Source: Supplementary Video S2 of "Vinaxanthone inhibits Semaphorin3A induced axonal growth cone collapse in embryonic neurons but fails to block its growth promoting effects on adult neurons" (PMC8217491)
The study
The authors culture isolated mouse sensory neurons, embryonic dorsal root ganglion (DRG) and adult trigeminal, and test how they respond to the signalling protein Semaphorin3A (Sema3A), with or without Vinaxanthone, a small molecule described as a Sema3A inhibitor.

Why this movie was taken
It is the Sema3A-without-inhibitor condition of the embryonic neuron assay. DRG neurons from E15 C57BL/6 mouse embryos were plated on laminin/poly-D-lysine coated glass and given NGF (50 ng/mL) to induce neurites. About 24 h after plating, when neurites with clear growth cones were present, the medium was replaced with medium containing 100 ng/mL Sema3A. There is no Vinaxanthone here. Single panel, greyscale, apparently transmitted light, with no fluorescent marker; straight seams and brightness steps suggest stitched tiles, and the black side bars are padding. Methods give one image every 20 min for 6 h; the file has 20 frames and no printed clock, so the exact time of each frame is unsure. Scale bar 100 µm.

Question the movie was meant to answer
How do the neurites and growth cones of NGF-treated embryonic DRG neurons behave over the hours after Sema3A is added?

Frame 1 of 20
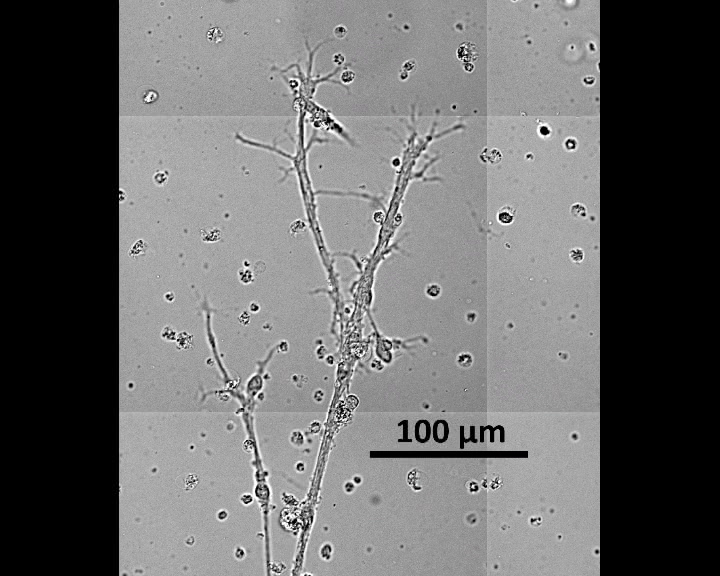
These are sensory axons from embryonic DRG neurons in an NGF-driven growth state, and the frame catches them while they still have elaborate, extended tips. Several axons probably run together in the thick trunk, whose smooth, parallel edges suggest a fascicle; it divides into two arms about 100–150 µm long, each ending in a spray of fine branches and finger-like protrusions. A thinner bundle beside it forks in the same way. A tapered, spindle-shaped cell already lies across the longer arm just short of its spray, and oval cells sit along the shafts and near the fork. They could be Schwann cell precursors or other glia, or small neurons, and without a marker I can't say. The granular round bodies scattered around are probably dead cells and debris from dissociation.

In such neurons, NGF acting through TrkA supports actin assembly at the growth cone, while microtubules fill and stabilise the shaft behind it and laminin gives integrins a grip. Sema3A is known to bind neuropilin-1 with plexin-A co-receptors, and its signalling dismantles peripheral actin, loosens adhesion and can raise contractility. With no inhibitor present, the experiment asks whether that signal overrides NGF: do tips merely lose their protrusions, or do shafts also withdraw? Exposure has probably just begun, and this single frame can't show whether any tip is advancing, stalled or already responding.

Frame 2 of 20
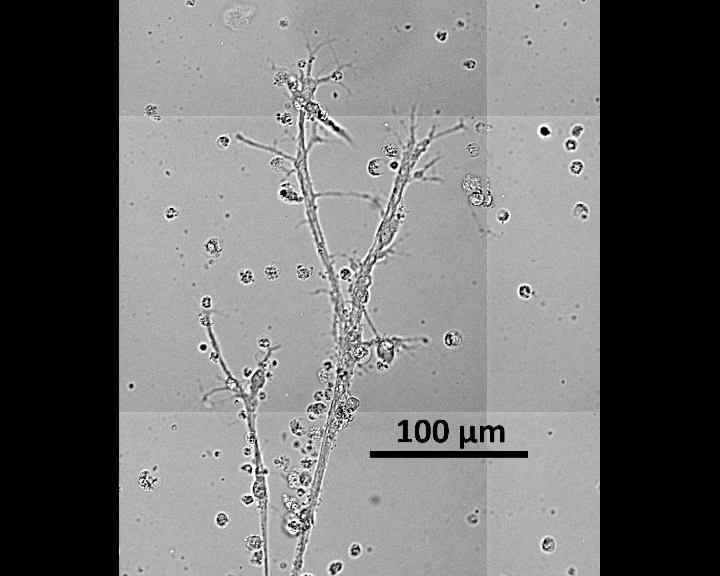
The axons hold their ground over this first interval: neither large arm shortens measurably, both still fork at the same place, and their shafts remain straight. Adhesion to the laminin and the microtubule core therefore still seem intact. The tips keep long, finger-like protrusions, and the side branches also persist, so Sema3A has not yet caused wholesale collapse here.

Change is limited to fine processes. Some filaments in the terminal sprays are thinner or repositioned, consistent with ordinary actin turnover or the start of Sema3A-driven loss. The thin bundle's leading axon may have lost its faint, splayed tip, but a granular body now sits there, so withdrawal of a few micrometres can't be told from masking.

Many granular bodies have changed position, and several now lie beside the shafts. They are probably loose debris carried by the medium, so I don't read them as axon fragmentation. The oval cells on the thin bundle stay with it, moving only slightly.

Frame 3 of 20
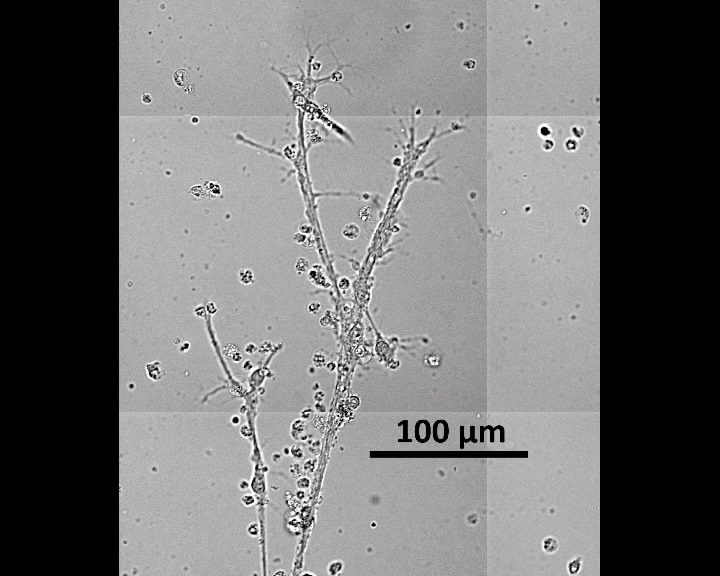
The axons still resist shortening: both large arms keep their fork and length, and their sprays still carry fine fingers, so Sema3A has not yet produced general collapse or shaft withdrawal. The longer arm's edges, smooth until now, are starting to look knobbly, which could be the first loss of support under its membrane, although the trunk below the fork is still smooth. Selective loosening of peripheral actin is possible, but ordinary turnover under NGF would look similar.

The clearest candidate among the fine processes is the side branch reaching from one arm toward the other. Its shaft persists, but its splayed end is fainter beyond a granular body now sitting on it. The thin bundle's leading axon still reaches roughly the same point, now between two granular bodies, which argues against withdrawal since frame 2. One curved branch of that bundle has straightened with its end nearly in place, perhaps under greater tension.

The cells on the axons are more dynamic. The one beside the main fork has become more irregular and lost the short side link that joined it to the trunk, while keeping its longer tether. The oval swelling midway along one arm is no longer distinct, so that cell may have flattened or migrated along the bundle.

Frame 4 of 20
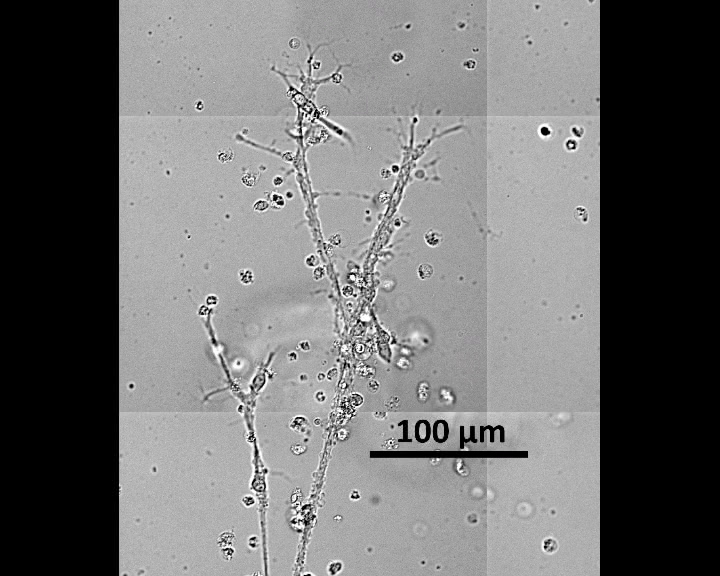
The thick bundle shows its first clear shaft-wide response. Its trunk, smooth-edged until the last frame, is now narrower and studded with small rounded blebs, and the longer arm's edges are knobbly too. Membrane is probably lifting off a weakened or contracting cortex all along the axons and not only at their tips. The trunk and fork have also crept about 2 µm toward the tips relative to bodies fixed on the glass, a small shift that could mark rising tension.

Reach is otherwise kept. Both large arms still end in branched sprays, and the bridging side branch reaches as far as before now that the body has left its end, but it has become thin and beaded. A faint filament extends past the bodies on the thin bundle's leading axon, so that tip probably remains active. The bundle's cell-bearing branch may be a few micrometres shorter.

The cell tethered beside the main fork has gone from irregular to a compact spindle lying closer to the trunk. The process it sent away from the trunk has thinned and is breaking up, leaving its swollen end behind on the glass.

Many loose bodies that lined the bundle have gone and some float out of focus, so the medium was probably disturbed. That could be a fluid exchange, which makes the time of Sema3A exposure uncertain and means flow could contribute to the blebbing.

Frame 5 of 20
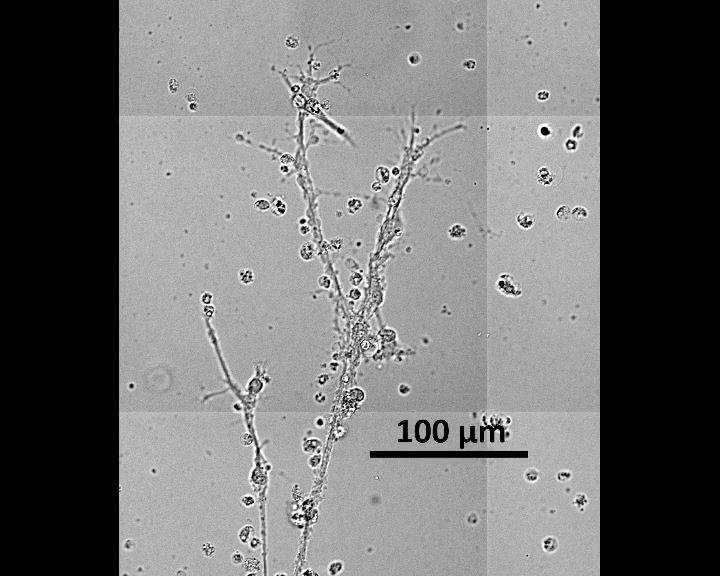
The neurons' finest processes now lose substance, adding to the blebbing of the thick bundle. The outward side branches of both large arms have become thin, broken, beaded lines, the bridging branch has faded further, and one arm's terminal spray has fewer distinct fingers. Their reach is largely unchanged, so cytoplasm is probably draining back and leaving retraction fibres stuck to the laminin, as expected if peripheral actin is lost while some adhesions hold.

The shafts hold their outer ends but not their position. The fork and the cells on the trunk move about 3–4 µm toward the anchored tips in this one step, while bodies on the glass stay put. The arms are therefore probably shortening from their base, pulling the trunk after them.

Attached cells contract too. The spindle beside the fork has rounded up, leaving ragged remnants and a thin tether. The cell on the thin bundle's branch has rounded as well, and the process beyond it has shrunk to a short fringe.

The change directly follows the disturbed medium of frame 4. Sema3A probably drives the axonal response, since 100 ng/mL is known to raise growth-cone collapse in E15 mouse DRG cultures within an hour (PMC4102519), but mechanical or thermal stress from a fluid exchange could contribute, particularly to the rounding.

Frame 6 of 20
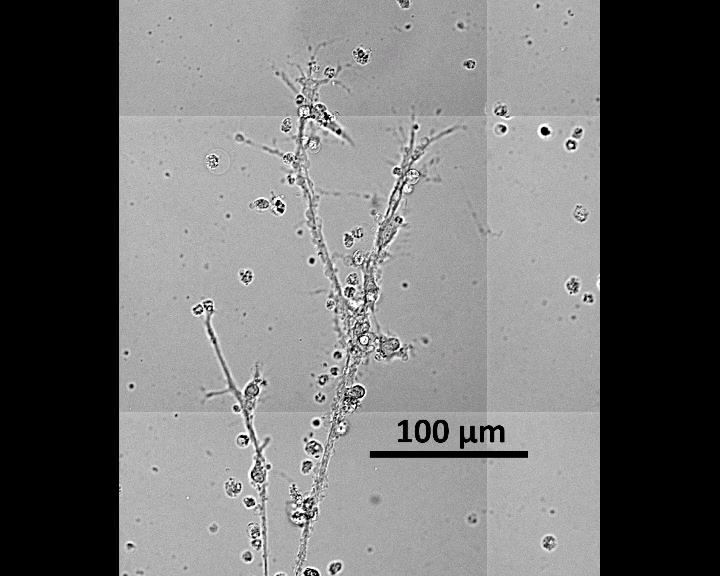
The thick bundle keeps contracting toward its tips while the fine processes stay depleted. The fork moves about 3 µm further distally and the trunk cells 1–2 µm, so over three frames the fork has travelled roughly 8 µm. The arms' tips are still anchored, so the arms are shortening from the base even though their reach looks unchanged. Actomyosin tension along the arms is a likely cause, but nothing here reports it.

The bridging branch is still a beaded line of the same length. The outward twigs of the shorter arm are fainter, and one has lost its outermost bead, so the actin-rich periphery fails to rebuild. Along that arm, a flattened cell now has a sharper spindle outline, with short parallel streaks projecting from the arm's flank beside it. These look like retraction fibres left as the cell or axon margin pulled inward, although a small focus change could also make them clearer.

The cell beside the main fork has become irregular again and shifted toward its ragged remnants, so its rounding in frame 5 was at least partly reversible, which fits transient contraction better than death. On the thin bundle, the branch cell sits about 3 µm nearer the shaft while the cell lower down edges distally, so the two are drawing together.

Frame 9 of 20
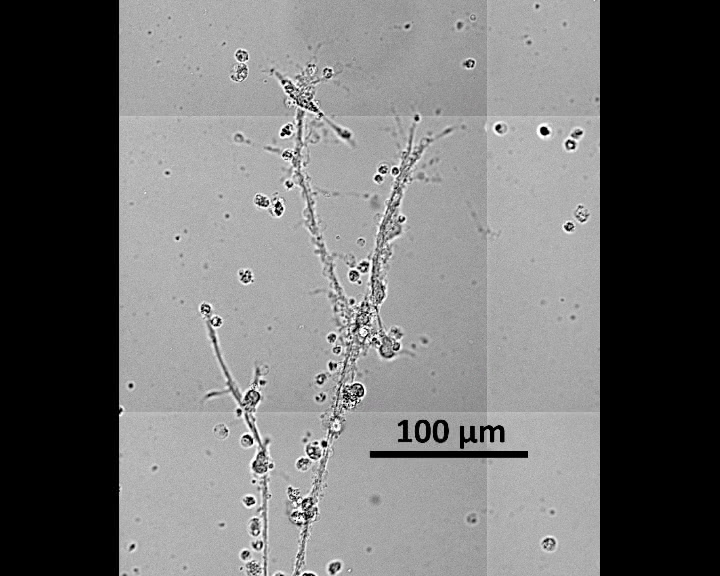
The axons still keep their tips in place while the bundle behind them is drawn forward. The fork moves about 5 µm further distally, while the trunk cells below it move only 1–2 µm, so most of the shortening is now near the fork.

Thinning of the finest processes spreads. The longer arm's outward side branch has broken into faint segments over an unchanged course, and its terminal spray has fewer clear fingers. Peripheral cytoplasm is probably still being lost without rebuilding, leaving adherent remnants. The leading axon of the thin bundle may be a few micrometres shorter, but loose bodies at its tip make this uncertain.

At the longer arm's tip, the spindle-shaped cell that has lain there from the start moves its bulk across the axon to the other side, stretching its trailing process into a thin strand with a swollen end. A bipolar cell migrating over the axon, perhaps glial, fits best.

On the thin bundle, the branch cell has moved closer to the shaft, and the lower cell has moved about 6 µm distally, reaching the base of a short spur that has shrunk to a stub. The two cells have drawn closer together, which could reflect contraction between them or migration. The cell beside the main fork has compacted again, which points to repeated shape cycling more than a single Sema3A-triggered contraction.

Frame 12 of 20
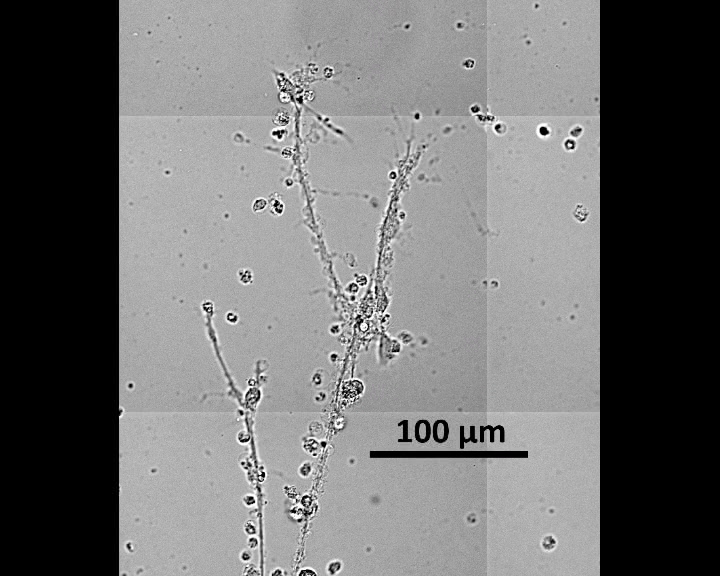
The axon tips now begin to give way, in sudden local steps. The shorter arm's outer terminal branch is lost between frames 10 and 11, so its thick end sits roughly 20 µm further back within about one 20 min interval. Fine filaments and isolated beads remain along the old course, as expected if cytoplasm pulls back while some adhesions hold. Sema3A–plexin signalling probably tips the balance toward actomyosin contraction and away from microtubule support, though the movie cannot separate these.

Withdrawal is selective. The thin bundle's side branch collapsed to a stub and a faint trace of similar reach in the first step, while its leading axon and the longer arm largely keep their length. That leading axon is thickening just behind its tip. The thick bundle still moves distally, by about 2–4 µm, mostly in the last step.

The thin bundle's lower cell breaks abruptly into dark granules in the first step, which looks like cell death; debris settling on it is less likely because its smooth outline vanishes. The spur beside it goes at the same time and the kinked shaft straightens, so losing that anchor may have released the bend. The spindle at the longer arm's tip has contracted, and its trailing process has become thin and beaded. The cell beside the fork has spread into a wedge, so the attached cells are not simply collapsing together.

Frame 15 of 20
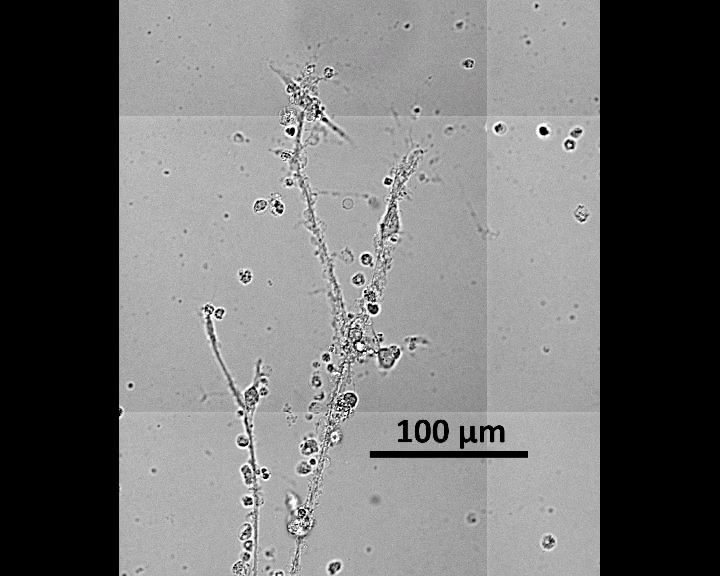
The thick bundle reverses direction. After creeping toward its tips for hours, it now moves back toward its proximal end: the whole trunk shifts about 4 µm together in the first step, and by this frame the cells along it have moved roughly 6 µm at the proximal end to 13 µm at the fork. Loose bodies on the glass and the bridging remnant stay put, so this is tissue movement, not drift. The balance of tension has probably tipped proximally as distal adhesions weaken, and part of the first jump may be recoil.

The shorter arm changes most, and late: until the last step it kept a dark, continuous core, which is now lost along its proximal half. What remains there is a granular strand, while the spindle-shaped cell further along, and some core beyond it, still stand out. The axon may have begun to fragment; a focus change could exaggerate the loss. Its terminal fingers are thinner but not gone.

At the longer arm's tip, the spindle's material moves back toward the shaft, leaving thin tails. The cell beside the fork compacts again on stretched tethers. The thin bundle's leading axon hardly shortens, by no more than about 3 µm, and keeps its thickened end, so the response remains uneven.

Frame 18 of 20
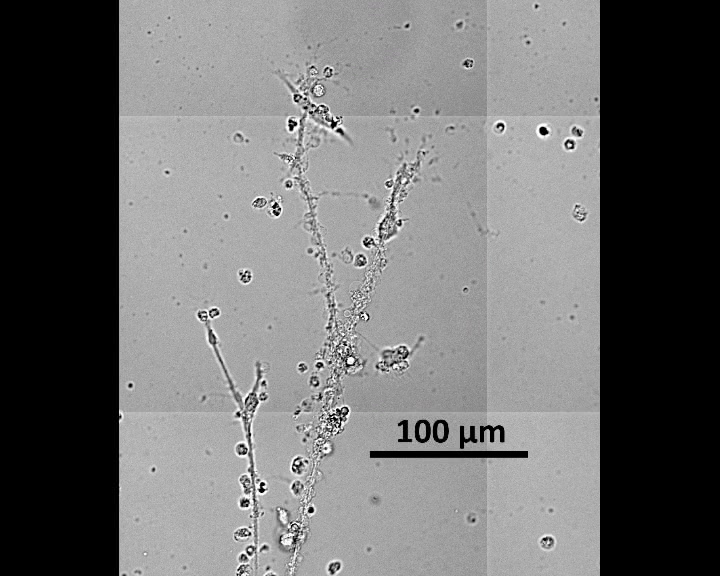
The main bundle keeps moving proximally, so contraction still exceeds adhesion. The fork and the cells on the trunk move back another 9–11 µm or so, in uneven jumps with little movement in the middle step, while the bridging remnant and isolated bodies on the glass stay put. The longer arm's tip remains anchored, so its shaft is stretched between that anchor and the retreating fork. Its core thins and, in the last step, breaks into beads over much of its length, and the shorter arm's base is now granular throughout. Both point to loss of the microtubule core or fragmentation.

The thin bundle's leading axon now withdraws. Its thick end moves back roughly 9 µm, rounding into an oval swelling and leaving a fine thread to the old tip. The end had already been thickened for some time, so this looks like a retraction bulb maturing, where cytoplasm and disorganised microtubules probably accumulate, though a small attached cell could look alike.

The cell beside the fork stays in place as the bundle leaves it, thinning their connection to a filament, and turns lobed. A smooth, rounded trunk cell turns granular in the last step, possibly dying.

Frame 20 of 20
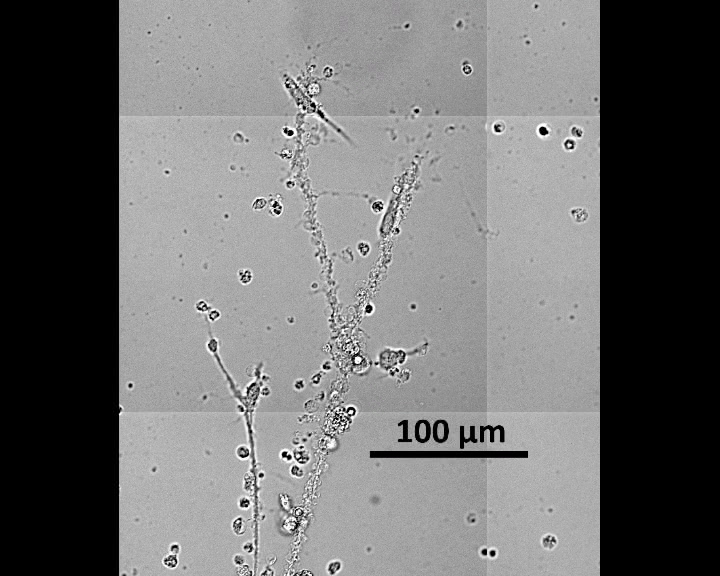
The main bundle stops moving proximally as its structural breakdown spreads. Cells at its fork hold position, while those nearest its proximal end jump about 10 µm back toward the fork in the last step, with smaller shifts between. Bodies on the glass stay put, so proximal tension has probably been released, perhaps because a shaft or adhesion outside the field gave way. The longer arm's beading now reaches its last continuous stretch near the tip, leaving a chain of vesicle-like beads along almost its whole course, which suggests microtubule loss or axon fragmentation, though focus could exaggerate this.

The thin bundle's leading axon withdraws another 4–5 µm or so, rounding its swollen end and leaving a thread to the old tip, which strengthens the retraction-bulb reading. Its side process fragments too, as its cell moves about 6 µm distally.

Attached cells differ: one lengthens along the shorter arm, while that beside the fork compacts.

Overall, the thick bundle blebbed and its fine processes thinned early, the bundle was then drawn first distally and later proximally, and tips and shaft cores gave way last. This fits Sema3A overriding NGF support, but without an untreated control, declining culture health could contribute.

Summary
NGF sustains these sensory axons through actin-rich tips, microtubule-filled shafts and adhesion to laminin. Sema3A signalling, known to act through neuropilin-1 and plexin-A, should oppose all three. Times assume 20 min per frame from frame 1, so they are approximate. At 0 h the axons bear elaborate fingers and smooth shafts. By 1 h (frame 4) reach is unchanged, but the trunk has narrowed and blebbed and the bridging branch is beaded. By 1.3–1.7 h (frames 5–6) fine processes thin into remnants, probably as peripheral actin and cytoplasm are lost while some adhesions hold. Meanwhile the thick bundle is drawn toward its anchored tips, the fork by about 15 µm and the trunk by 7–10 µm up to 3.7 h (frame 12). At 3.0–3.3 h (frames 10–11) the shorter arm's end drops back about 20 µm. From 3.7 to 6 h the bundle reverses and the fork moves about 20 µm proximally, suggesting that tension has shifted and adhesion weakened. By 6.3 h (frame 20) the thick bundle is a chain of vesicle-like beads, while the thin bundle's leading axon has withdrawn roughly 15–20 µm into a probable retraction bulb.

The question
The movie answers this partly. It shows clearly what these neurites do: tips lose fingers and side branches without regrowing them, axons shorten unevenly, and the thick shafts bleb early and finally lose their continuous cores (frames 15–20). No axon shows sustained advance, so growth is not preserved here. Growth-cone loss followed by slower axon retraction matches other embryonic mouse DRG axons given Sema3A (PMC2217550). The longer arm degrades largely in place, so loss of structure exceeds its net shortening. Causation is less clear. The paper's companion movies, with Vinaxanthone alone or before Sema3A, show bundles that keep smooth shafts and grow new branches, by more than 100 µm in the second. That argues against general failure in culture, but each is one field and neither is an untreated control. Here only two bundles are visible, the time of addition is uncertain, and the medium is disturbed near frame 4. If the replacement medium lacked NGF, that alone could add some retraction, as it does in DRG cultures within 2.5 h (PMC2217550).

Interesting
First, cells along the bundles fare differently. The spindles on the two arms stay intact while axons beneath them fragment, but the thin bundle's lower cell breaks up abruptly near frame 10 and a trunk cell turns granular near frame 18. Glial or fibroblast identity is a guess. Sox10, S100 and βIII-tubulin staining, with neuropilin-1 and a caspase reporter, would test whether sensitivity differs by cell type.

Second, the thick bundle blebs and beads along its length, whereas the thin bundle keeps a continuous core and retracts. This could mean degeneration versus retraction, perhaps from different neuron subtypes or health. Blebbing by 1 h is much earlier than the axonal calcium rise seen about 15 h after NGF withdrawal, which comes shortly before membrane spheroids (PMC6399429), so a cortical or contractile response seems likelier at first. I am moderately sure of the difference, but with one bundle of each kind. Tubulin imaging, caspase or SARM1 inhibition and viability dyes, with vehicle controls, would help.

Third, the thick bundle is drawn distally, then proximally, and its proximal trunk cells spring back about 10 µm in frame 20. Motion relative to fixed debris is convincing; changing tension is probable. Traction-force imaging, blebbistatin or laser cutting could test it.

